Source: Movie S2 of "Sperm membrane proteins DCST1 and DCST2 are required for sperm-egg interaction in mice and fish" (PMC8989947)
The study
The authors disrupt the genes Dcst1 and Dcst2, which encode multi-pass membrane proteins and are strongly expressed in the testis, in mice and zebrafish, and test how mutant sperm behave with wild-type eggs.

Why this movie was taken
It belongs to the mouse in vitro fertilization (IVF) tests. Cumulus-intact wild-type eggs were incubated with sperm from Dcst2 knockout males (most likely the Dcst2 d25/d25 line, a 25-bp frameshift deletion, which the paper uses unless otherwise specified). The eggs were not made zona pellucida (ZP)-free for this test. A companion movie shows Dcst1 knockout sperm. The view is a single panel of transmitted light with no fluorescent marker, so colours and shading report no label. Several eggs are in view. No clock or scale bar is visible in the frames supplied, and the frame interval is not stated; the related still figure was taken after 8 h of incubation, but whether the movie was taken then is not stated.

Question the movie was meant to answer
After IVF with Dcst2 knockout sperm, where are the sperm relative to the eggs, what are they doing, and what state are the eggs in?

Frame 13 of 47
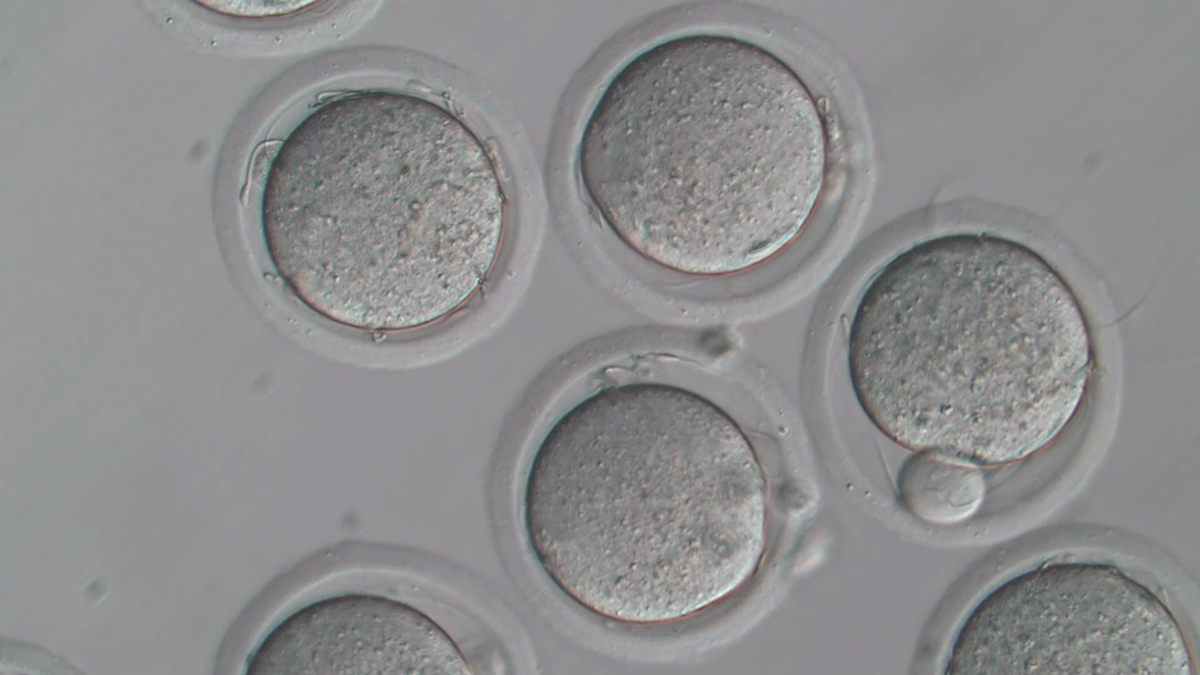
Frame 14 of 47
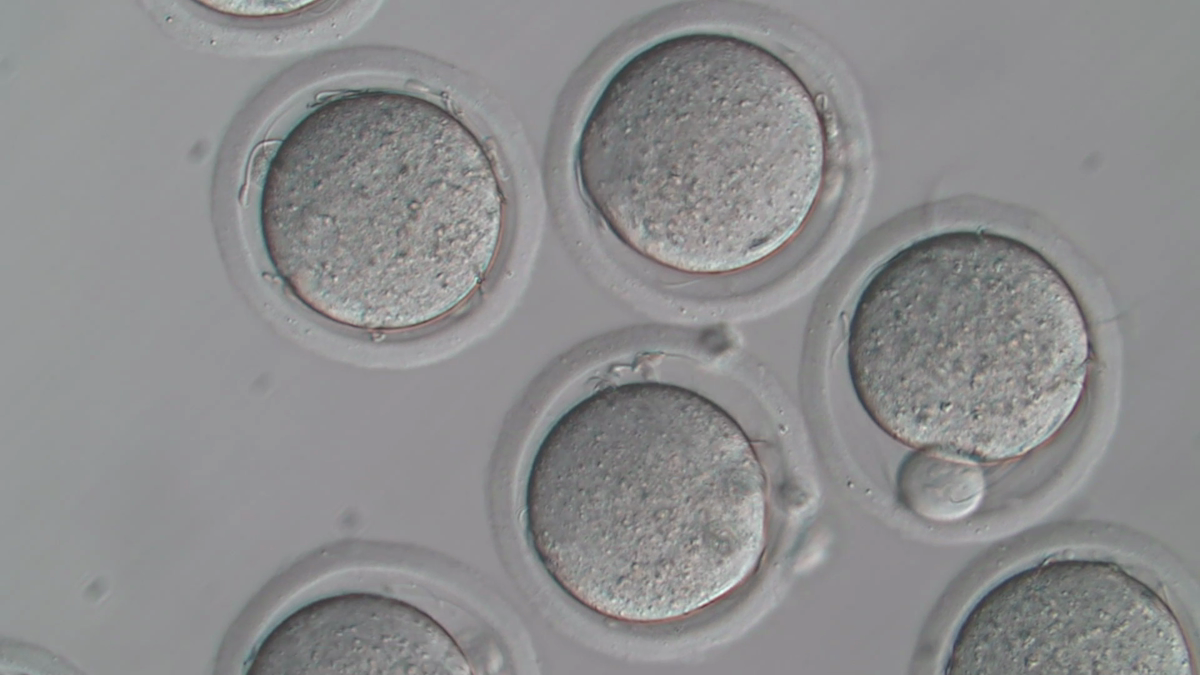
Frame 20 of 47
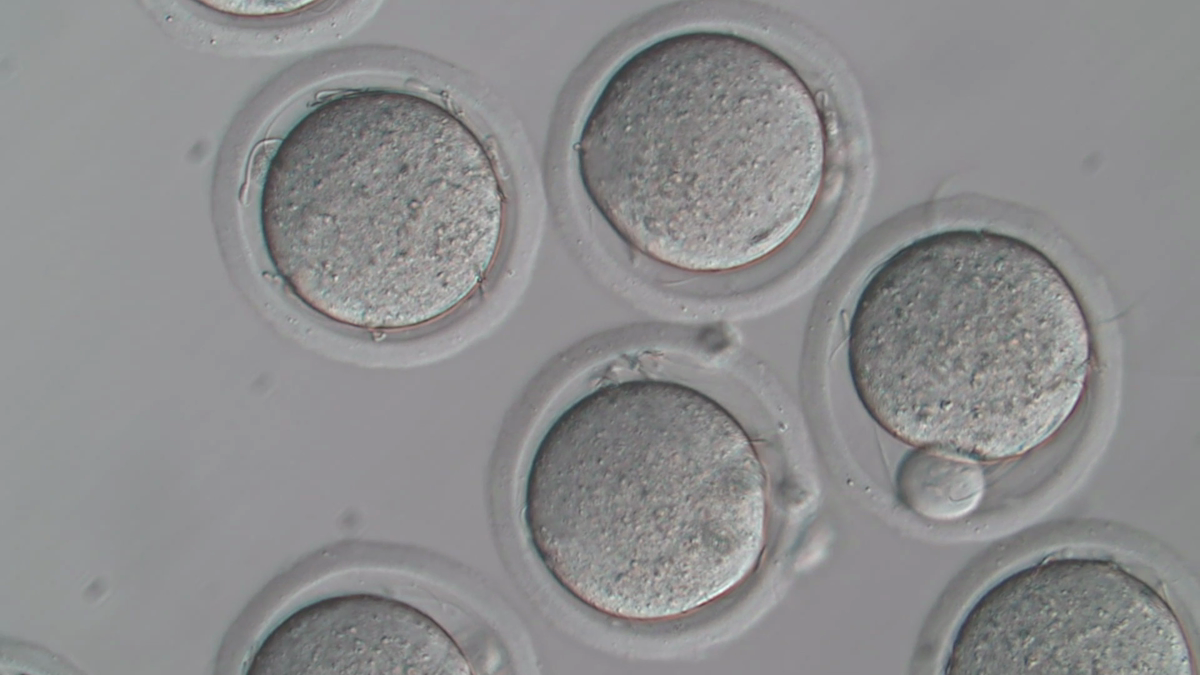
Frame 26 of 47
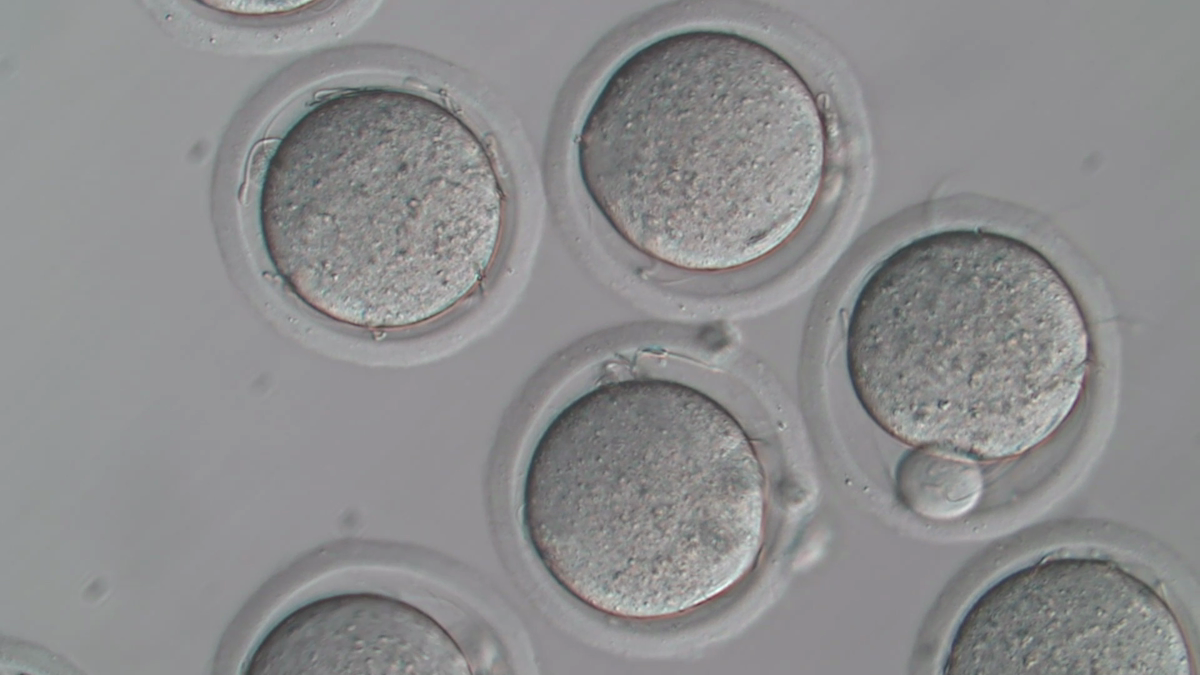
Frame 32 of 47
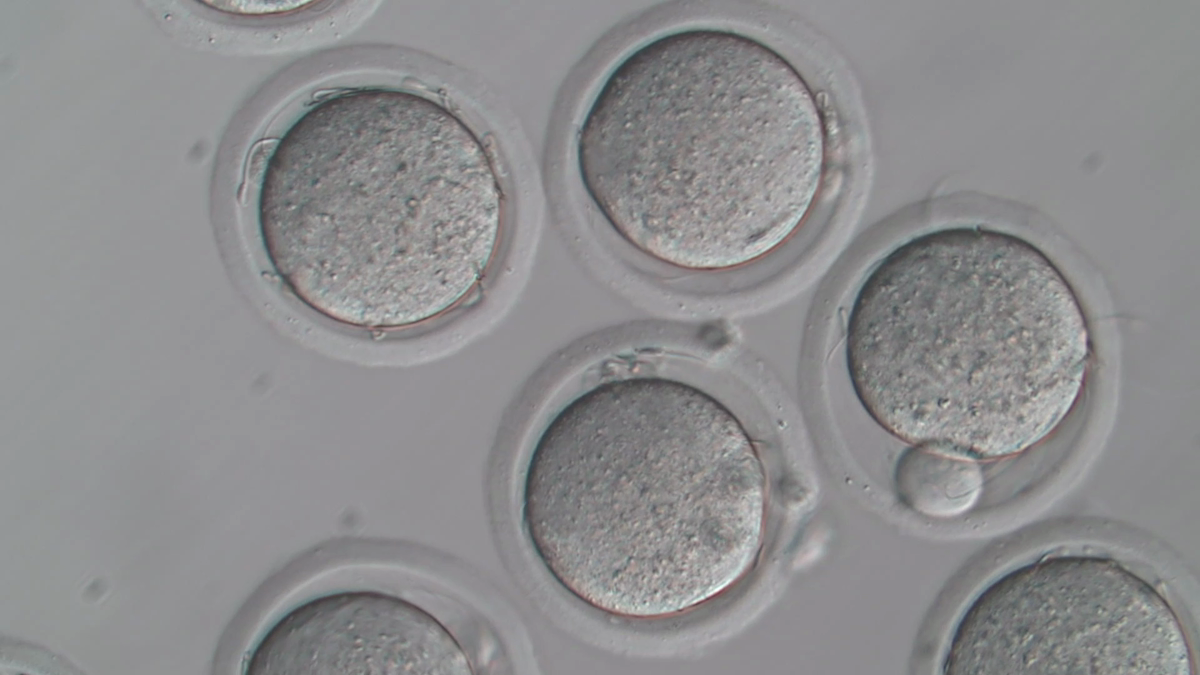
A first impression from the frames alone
A flagellum seems to change from moving to nearly fixed at the oolemma. Seen: through about frame 13 this fine tail changes shape, including a broad arc. From about frame 14 it is mostly a short straight line crossing the oocyte margin at the same place and angle through frame 46. A brief change around frame 25 cannot be excluded, and some frames are absent from the sheets. Notes 2 and 3 recorded the shape change but not the later steadiness. Known: in wild-type mouse IVF the fertilizing sperm stops beating at fusion, but non-fertilizing sperm can also stop. Inference: this may catch one sperm becoming held, stuck or exhausted. Firm adhesion without fusion is the reading most compatible with the mutant. A rare fusion is possible but unsupported, because no head is seen entering.

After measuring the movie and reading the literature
A mutant sperm tail held steady at egg
In one egg incubated with Dcst2-knockout sperm, the base of one sperm tail stays straight and shifts along with the egg surface for 33 frames, but the change from moving to still falls on a jump in the movie, so the sperm was not actually seen to stop.

Two tests come out against, or are missing for, the claim that this sperm was caught stopping. The change falls on a jump in the movie, and no wild-type mouse movie, depth stack, clock or fusion dye exists to say what the steadiness means.

Mouse sperm that lack DCST2 cross the zona and collect beside the egg, but do not fuse with it. The first reader saw 1 tail, on 1 egg, change from moving to nearly fixed.

The steadiness is real. The line wanders and forms an arc in frames 5-13, then is short and straight in frames 14-46. Its angle scatters by 1.40 degrees before and 0.26 degrees after, once slow drift is removed. Another sperm on the same egg still moves throughout the later period, so the movie is not frozen.

The stop is not recorded. Between frames 13 and 14 all 4 eggs measured shift together, and the background, zona and another sperm lose their match. The line was also steady in frames 1-4 before it moved. Only a short part of the tail is in focus; the rest may still beat. Simple pixel-change measures do not show a clear quieting.

The most useful result is what the line is attached to. From frame 14 to 46 the oocyte turns by about 4.7 degrees inside a zona that barely moves, and the base of the line shifts 11.8 pixels relative to the zona, in the same direction as the nearby oocyte (8.3 and 6.9 pixels). That argues against a base stuck in the zona and for a sperm on the egg membrane, for this one line. The match is not perfect: the line leads the oocyte for part of the time and its outer part turns less than its base, and in frames 1-4 the two did not move together. It may pivot, or even push the egg round.

The best reading is adhesion, with the tail paused, weakly beating or beating out of plane. That it is unfused is inferred from the paper, which reports no fertilization in 197 eggs and no fusion in 73 eggs for this mutant, while binding is intact. The paper's motility data concern free sperm and, in the parts I read, no individual tail is followed.

Pauses and weak beating of adhering sperm, adhering non-fertilizing sperm in intact eggs and stopping of perivitelline sperm within 20 minutes are already known. What is left as new is one steady tail base on one egg with this mutant. An arrest without fusion would be interesting, but this movie cannot show it. A continuous, clocked recording through depth, with wild-type controls and fusion and viability dyes, is needed.

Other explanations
1. Jump artefact: missing time, stage movement or refocus between 13 and 14 makes the change look abrupt. For: the whole field breaks there. It does not explain 33 steady frames. 80% as the cause of the apparent suddenness. 
2. Temporary pause. For: steady in 1-4, then moved; pauses of about 3 s are described in adhering wild-type sperm. No clock, so untested. 45%. 
3. Beating goes on out of plane. For: the line ends in a defocused smudge. Against: little residual oscillation at the in-focus base (sd 0.26 deg). 30%. 
4. Different sperm before and after the jump. For: across 13-14 the line goes -36.8 to -30.5 deg while the oocyte turns -1.25 deg. Against: frames 1-4 show a similar line at nearly the same place. 20%. 
5. Held by the zona. Against: the base moves 11.8 px relative to the zona. For a partial hold at the outer end: the outer part turns less (3.5 against 6.0 deg). Base stuck in zona 5%; distal end touching or caught 20%. 
6. Sperm-egg fusion. Against: 0% of 197 cumulus-intact eggs fertilized, 0 fused sperm in 73 eggs; no head entry seen. 2%. 
7. Frozen or repeated frames: excluded, a neighbouring sperm and the egg move.
These are not mutually exclusive.

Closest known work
Nearest: PMC12894720 (passages opened): sperm in the perivitelline space of zona-intact eggs, including adhering sperm that do not fuse; an immobile flagellum plus a head on the oolemma is used as a fusion criterion. Same: adhesion and tail behaviour in intact eggs. Differs: wild-type, clocked and followed through depth. 
PMC11560130 (passages opened): moving acrosome-reacted sperm in the perivitelline space had stopped after 20 min; also arrest after acrosomal exocytosis on coverslips without an egg. Not a fusion mutant. 
PMC4990900 (passages opened): fertilizing sperm stop about 2 min after contact; low-amplitude non-fusing beating and about 3 s pauses. ZP-free, wild-type. 
PMC8055269 (passages opened): motile Dcst1/2 KO mouse sperm accumulate in the perivitelline space, Video 1 (video itself not seen). 
PMC13482280 (passages opened): rat Dcst1/2 double KO, accumulate, bind, do not fuse. 
Left as new: only one steady tail base on one egg with Dcst2 KO sperm, shifting with the egg surface.

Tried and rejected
First circle fit locked onto a wrong centre; discarded and redone in a check, then checked without a fitted centre in a check. Direct matching of the oocyte to frame 14 weakens to 0.42-0.46 by frames 41-46, so late rotation was rechecked step by step; the values agree within about 0.6 deg. 
A beat-phase test to measure time lost at the jump was inconclusive: fit R2 0.54 before, 0.25 after. No duration is claimed. 
Pixel-difference: the tail box falls only from 2.24 to 1.62, and sector sd does not fall at all; both mix in drifting egg texture, so neither is used as evidence of stopping. 
S1 angle tracking of the top radial tail failed because the ring mixed several stripes. A steady S1 line at 158 deg had sd 0.54 deg and did not turn with nearby egg-surface features; it is not shown to be the same kind of attachment. 
Before the jump, frames 1-4, the line turned about +1 deg while the oocyte turned -0.4 deg: shared drift was not seen there.

